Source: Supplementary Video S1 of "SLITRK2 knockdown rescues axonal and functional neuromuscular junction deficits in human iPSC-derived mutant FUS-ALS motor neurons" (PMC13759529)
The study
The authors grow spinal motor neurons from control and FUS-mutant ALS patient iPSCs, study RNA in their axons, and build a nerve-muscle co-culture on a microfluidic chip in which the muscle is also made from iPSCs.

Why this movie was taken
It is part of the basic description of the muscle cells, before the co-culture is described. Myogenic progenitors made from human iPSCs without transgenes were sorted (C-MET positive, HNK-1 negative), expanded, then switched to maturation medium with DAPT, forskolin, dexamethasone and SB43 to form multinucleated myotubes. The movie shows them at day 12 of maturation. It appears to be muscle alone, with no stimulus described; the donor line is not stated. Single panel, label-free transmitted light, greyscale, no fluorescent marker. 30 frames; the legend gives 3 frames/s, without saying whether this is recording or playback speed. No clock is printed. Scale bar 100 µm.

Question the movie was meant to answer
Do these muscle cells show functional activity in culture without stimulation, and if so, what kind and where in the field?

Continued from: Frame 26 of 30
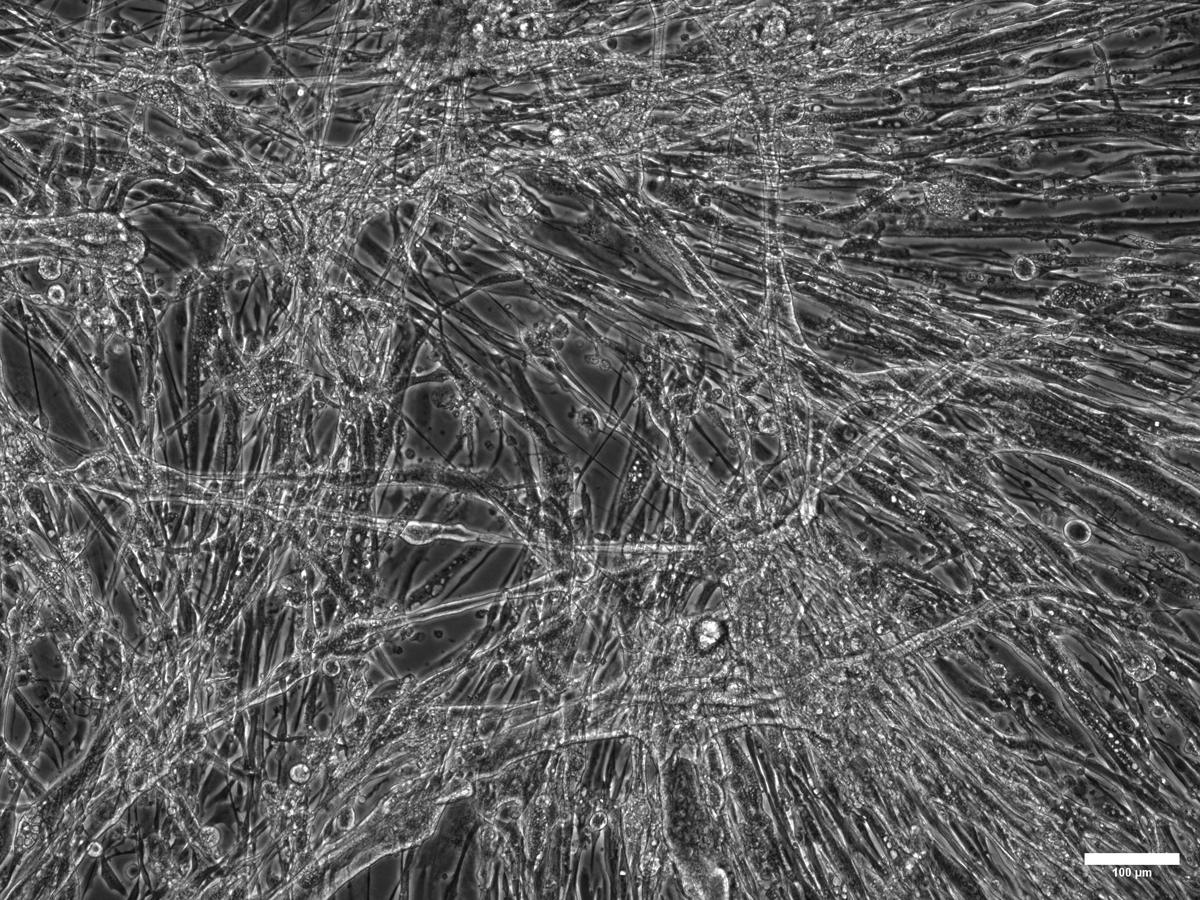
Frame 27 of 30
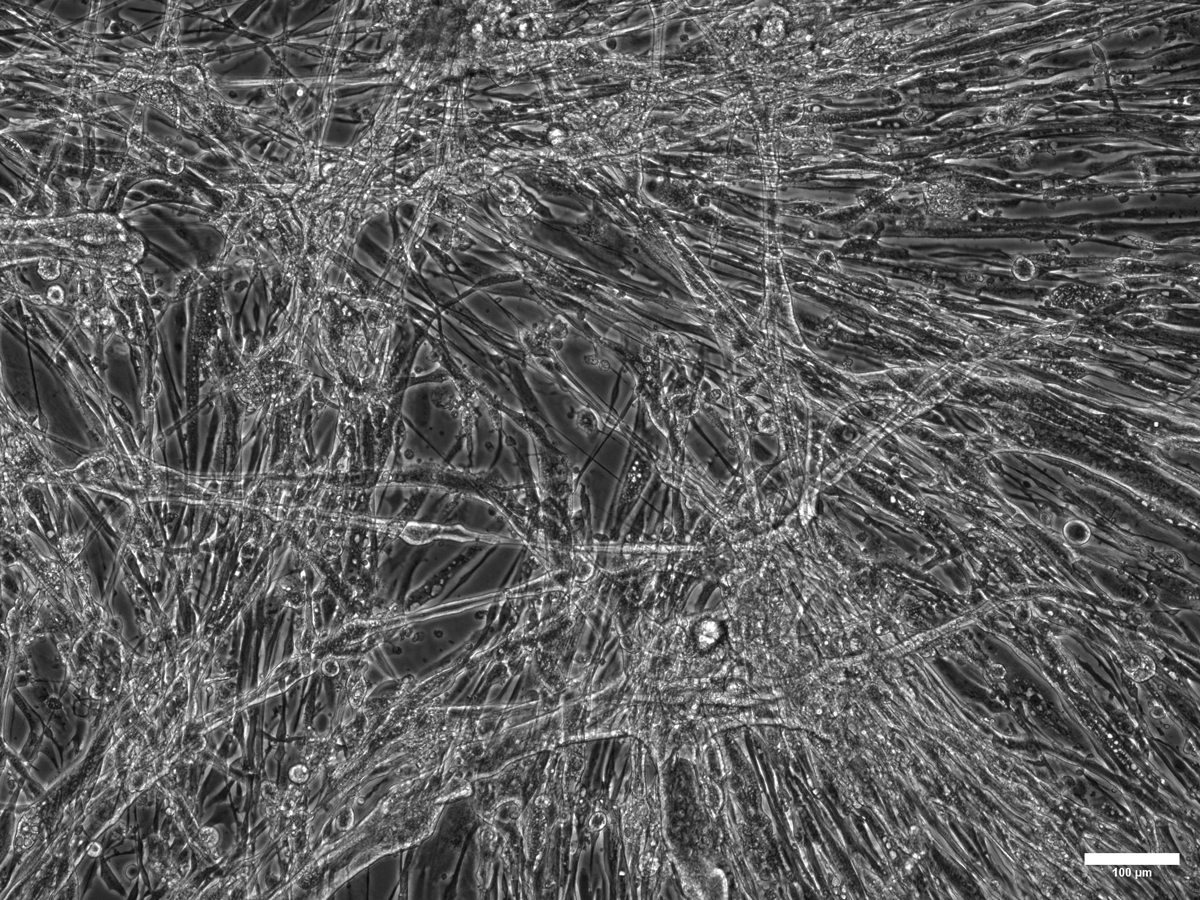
The junction's myotubes are at rest. The whole field jumps together by nearly 1 µm, again as a nudge to the dish or stage would move it, but relative to the quiet sheets the bright round body and the knot move by less than half a micrometre. The thick tube's swelling stays compact and its neck is unchanged.

The quiet supports frame 26 as the end of a full relaxation. Most cross-bridges have probably detached as calcium returned to the sarcoplasmic reticulum. At the spacing of the earlier pulls, another twitch was due about now, three frames after frame 24, and none is visible. It may have been skipped or weak, or it may have fallen between frames, so one missing event does not show that the run has ended.

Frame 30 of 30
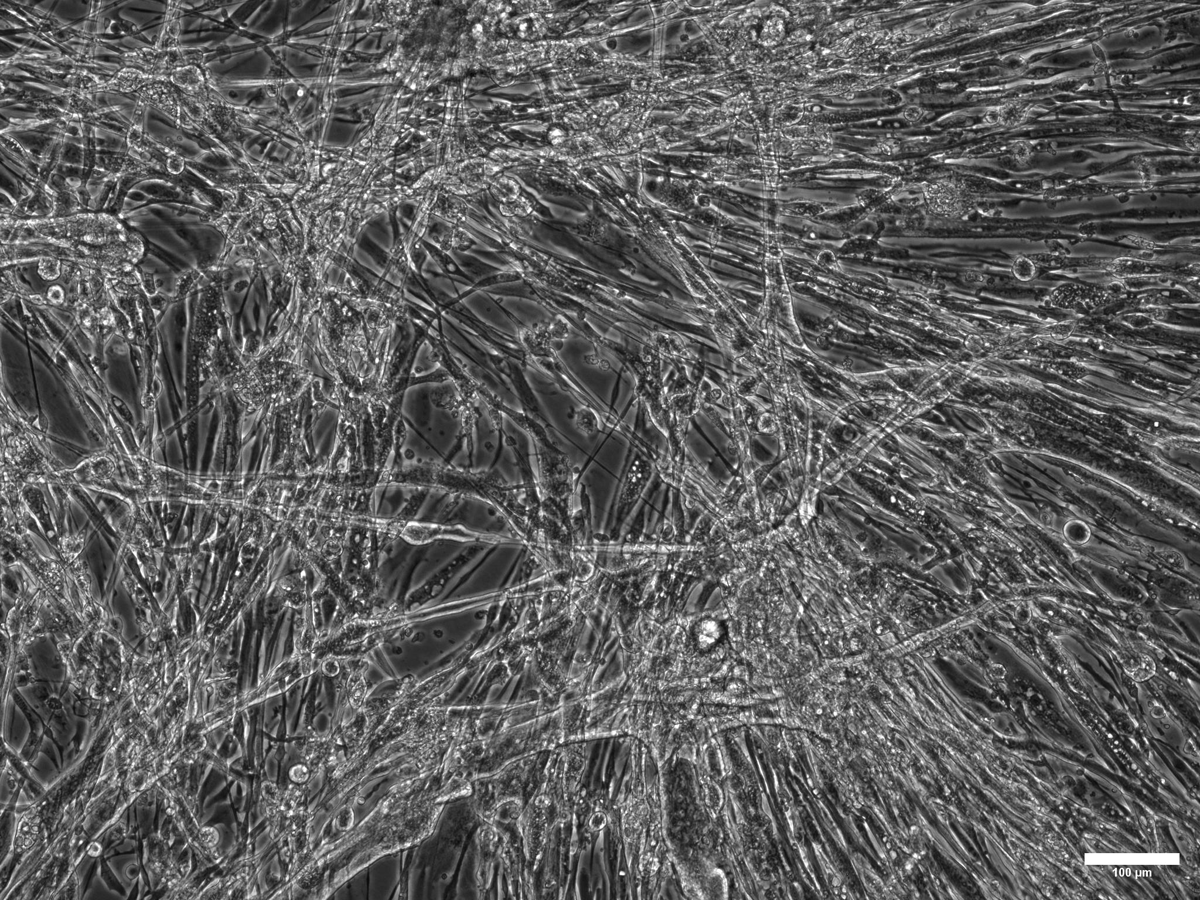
A different group of myotubes ends the movie with a twitch of its own. At frame 29 the separate crossing of tubes that moved at frame 2 is pulled again by 1-2 µm, in nearly the same pattern, and recovers by frame 30. The central junction stays at rest meanwhile, apart from a settling of about half a micrometre by frame 28, so the two groups can fire independently. The outlying sheets hold still.

Across the movie, myotubes contract repeatedly without described stimulus or apparent nerve. The junction gives five clear twitches, at frames 3, 6, 8, 21 and 24, with weak pulls near 11, 14 and 18, roughly one every three frames (about 1 s if recorded at 3 frames/s) until it falls quiet after frame 26. Fibres at both sites probably have working excitation, calcium release and cross-bridge cycling, although the drivers remain unidentified and much of the motion is passive. Three frames per cycle is too sparse to tell real changes in strength from chance sampling of brief twitches. Stillness elsewhere does not show that those fibres are immature; they may be silent or firmly anchored.

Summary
Human iPSC-derived myotubes contract when depolarisation or calcium release lets myosin pull on actin, and relax as SERCA returns calcium to the sarcoplasmic reticulum. None of these molecules is visible here; the movie shows only movement. If 3 frames/s is the recording rate, a separate crossing of tubes twitches first, at frame 2 (0.3 s), and the central junction follows at frame 3 (0.7 s). The junction's sheet and the round body it carries move 3-4 µm toward the fibres of its lower border, while the swelling of a thick tube slims and slides outward; all recover by frame 4 (1.0 s). Smaller twitches with the same pattern come at frames 6 and 8 (1.7 and 2.3 s), and weak pulls of about 1 µm or less near frames 11, 14 and 18. Strong twitches return at frame 21 (6.7 s) and frame 24 (7.7 s), the largest at nearly 5 µm, with full relaxation by frames 22 and 26. The junction is then quiet, but the separate crossing twitches once more at frame 29 (9.3 s). The outlying sheets hardly move during twitches. Three small jumps of the whole field, at frames 5, 15 and 27, are not contraction.

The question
Yes. Some myotubes contract repeatedly without any described stimulus or apparent nerve. The activity is brief, reversible twitching centred on the junction, including the thick tube entering it, with a second, independent site at the separate crossing; it is not a uniform field-wide beat. Five junction twitches are clear, and with the weaker pulls they recur about every three frames (roughly 1 s) until frame 24, with very variable visible strength. The movie does not identify the fibres that generate force, show calcium or action potentials, or reveal what fraction of myotubes is functional. With about three frames per cycle, the rhythm is suggestive only, and the uncertain frame rate leaves the durations provisional.

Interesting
1. Visible strength fades from frame 3 to frame 14 and returns by frames 21-24. Calcium release or recruitment may wane and recover, or sampling near three frames per cycle may catch brief twitches at shifting moments. I am confident of the pattern and unsure of its cause. Recording at 50 frames/s or more with a calcium reporter would separate these.

2. Every junction twitch repeats nearly the same pattern, squeezing tissue toward the lower border and stretching it beside the spanning fibre. This suggests one large branched myotube or a coupled group. In rat myotube cultures, near-synchronous firing has been tentatively linked to electrical coupling (PMC5095645). Gap-junction block, tetrodotoxin or cutting one fibre could test this.

3. The separate crossing twitches at frames 2 and 29 in the same pattern, the second time while the junction is at rest. It is probably an independent group with a slower or irregular rhythm, but two events cannot set a rate. Longer field-wide calcium imaging would show this, and electrical stimulation combined with traction-force measurement would tell whether the still sheets are inexcitable or simply anchored.

